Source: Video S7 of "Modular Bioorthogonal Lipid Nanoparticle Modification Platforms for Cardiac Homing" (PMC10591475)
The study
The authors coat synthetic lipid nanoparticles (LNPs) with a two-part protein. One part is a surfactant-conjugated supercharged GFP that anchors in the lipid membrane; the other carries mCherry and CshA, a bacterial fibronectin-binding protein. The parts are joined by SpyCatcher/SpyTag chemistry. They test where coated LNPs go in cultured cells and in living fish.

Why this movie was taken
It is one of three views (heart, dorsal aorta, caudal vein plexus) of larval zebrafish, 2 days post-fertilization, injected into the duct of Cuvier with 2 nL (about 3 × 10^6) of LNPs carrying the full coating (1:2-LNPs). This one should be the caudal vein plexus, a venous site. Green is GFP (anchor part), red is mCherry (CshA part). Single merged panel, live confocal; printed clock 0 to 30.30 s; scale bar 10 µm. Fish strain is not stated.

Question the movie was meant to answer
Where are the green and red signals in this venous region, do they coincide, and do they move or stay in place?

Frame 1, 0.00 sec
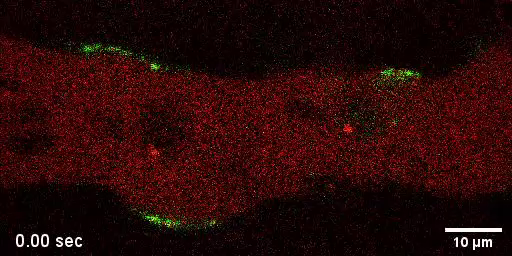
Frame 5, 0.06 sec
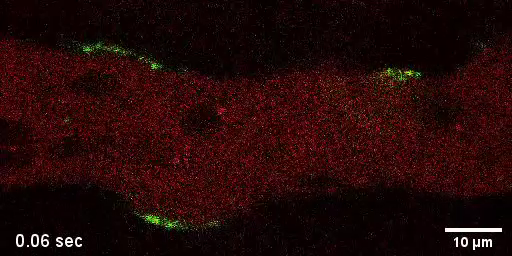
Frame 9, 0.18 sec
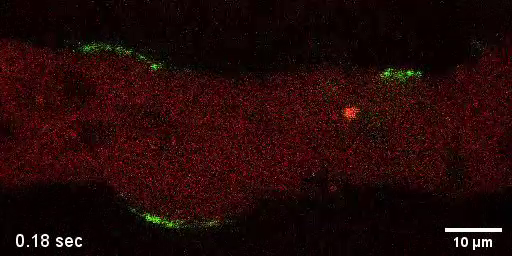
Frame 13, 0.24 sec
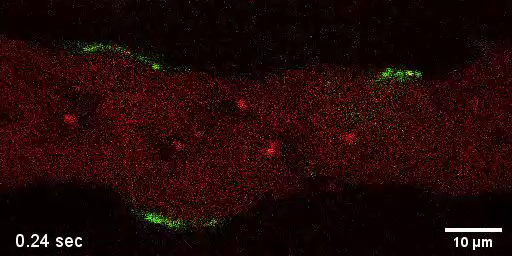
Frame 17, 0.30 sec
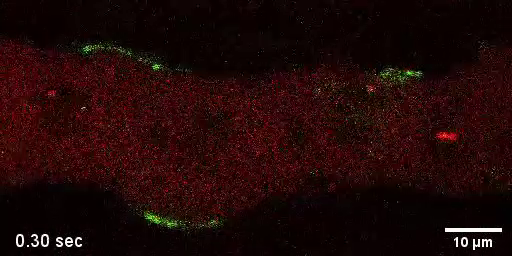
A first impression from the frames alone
The two halves of the LNP coat sit in different compartments: GFP anchor on the wall, mCherry-CshA in circulating plasma. Seen: fixed wall sites are GFP-rich with little stable mCherry, while mCherry fills the lumen and falls only slightly over 30 s (under 10% in most of the lumen, by the notes). A SpyTag/SpyCatcher bond is covalent, so an intact coat should give matching signals. The fibronectin-binding half is also the half expected to hold material to a vessel, yet it is the one not visibly held. Possible causes, all inferred: excess unanchored mCherry-CshA, proteolysis between the parts, loss of the surfactant anchor, capture of LNPs lacking CshA, or adsorption of free supercharged GFP. Plasma fibronectin could also occupy CshA before it reaches the wall. Acid quenching fits poorly, because mCherry usually tolerates acid better than GFP.

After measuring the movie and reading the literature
Nanoparticle coat's two coloured halves mostly part company
In one injected zebrafish, the green anchor half of a nanoparticle coat sat at 7 of 7 spots on a vein wall with little of its red partner, while the plasma was red with almost no visible green, most simply because part of the dose was never joined or was not cleaned up.

The coat was designed as one piece: a green anchor covalently joined to a red, fibronectin-binding arm. If it stayed whole, green and red should keep one ratio everywhere. In this vein they do not. What cannot be tested comes first: there are no raw channels, uninjected fish, lipid label or gel of the dose, and only one vein movie of the full coat.

The first look misleads. The red channel has a ridge at the green wall sites, but a fish given particles without mCherry shows the same spill. Red minus blue removes it. By that measure 7 of 7 wall spots fall below half the heart's red-to-green ratio, against 1 of 28 heart spots, and synthetic red added at the heart's ratio is recovered. A fit allowing for the plasma edge is less extreme, up to 0.30 against 0.62, so the wall is poor in mCherry, not shown to be empty. Plasma is the reverse: red 46, green 0.6. Once flickering wall signal is masked, 21 moving green detections remain; 15 are mCherry-poor and 6 carry both colours. So some joined coat circulates, and where separation happens is not settled.

The simplest cause is ordinary. The joining reaction stops near 80%, clean-up was optional, and one permitted filter has a cut-off below the red protein's own mass. Free red protein alone fills plasma in the same way and leaves no green wall. A mixed dose would explain the plasma well. It explains the wall less well: green-only particles gave 1 fixed spot and the half-coat without CshA gave none.

Breakage in the fish therefore stays open. So does earlier bleaching of wall mCherry, because red fades faster than green: heart spots below half rise from 1 of 28 to 7 of 17 in 30 s. Bleaching cannot make plasma lack green, but unknown contrast could hide weak plasma green. Vessel edges also drift by up to 18 pixels, so loss of wall green is not simple release.

The full split repeats in neither of the other two full-coat movies: the aorta has no wall signal and the heart keeps both colours; red plasma repeats in both. The paper prints this vessel in Figure 6a without remarking on the split and credits fibronectin for vein retention; Figure S27 adds no distribution data. Label and coat separation is known elsewhere, as is particle capture by caudal-vein endothelium. What remains is a caution: vein retention in this fish is not evidence of CshA homing.

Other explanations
1. Breakage in the fish (proteolysis or anchor loss): about 15%. For: GFP-only particles do not line the vein in S13, so an intact coat might deliver the anchor first. Against: 27 of 28 heart spots keep both halves at the start; no time course or gel.
2. Wall mCherry already bleached before recording: about 15% for the wall half. For: in the heart the slope falls 0.62 to 0.51 in 30 s and spots below half rise from 1/28 to 7/17; the S7 floor falls 0.20 to 0.12 in about 3 s. Against: 7 of 7 spots low from the start, 5 of 5 at the end including spots that newly appeared; 15 of 21 moving green detections also low. It cannot explain GFP-free plasma.
3. Display effects (contrast, clipping, different settings): about 10% as main cause. For: compressed merged movies, unknown settings; weak plasma GFP may be hidden. Against: the same measure finds mCherry in the heart, and plasma R-B is similar in S5 and S7 (52, 46).
4. Autofluorescence or green transgene: under 5%. No green wall in S16, but strain is unstated and no uninjected fish is shown.
5. Acid quenching: poor fit; GFP is usually the more acid-sensitive (established knowledge).

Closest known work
Nearest: PMC10591475 (opened, source): same movie and printed panel; unreacted-anchor explanation given for 1:3-LNPs, not for 1:2-LNPs in the vein. Left as new: only the measured mismatch (7 of 7 vein spots versus 1 of 28 heart spots) and the caution it gives. 
PMC11936020 (opened): two labels on liposomes separate in serum and cells; same principle, lipophilic dyes in cultured cells. 
PMC6063868 (opened): PEG detaches from nanocrystals under flow and endothelial contact; coat loss in microfluidics, not in fish. 
PMC9665412 (opened): caudal-vein scavenger endothelium takes up nanoparticles through Stabilin-2; same site and route, no two-part coat. 
PMC8384253, PMC11082148: search results only.

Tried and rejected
Raw red ridge at the wall: rejected, since the mCherry-free movie shows the same spill. Unmasked moving-speck counts: withdrawn, mostly wall flicker; replaced by a check. My earlier statement that the halves are apart before anything reaches the wall: narrowed, since 6 of 21 moving green detections carry both. Early-minus-late regression (0.07, 0.18, -0.06): contaminated by drift. Late S7 slopes: biased negative by the lumen edge. S7/S16 dose comparison: settings unknown. Repeats: '5 of 5' was too generous; the full split repeats in 0 of 2.

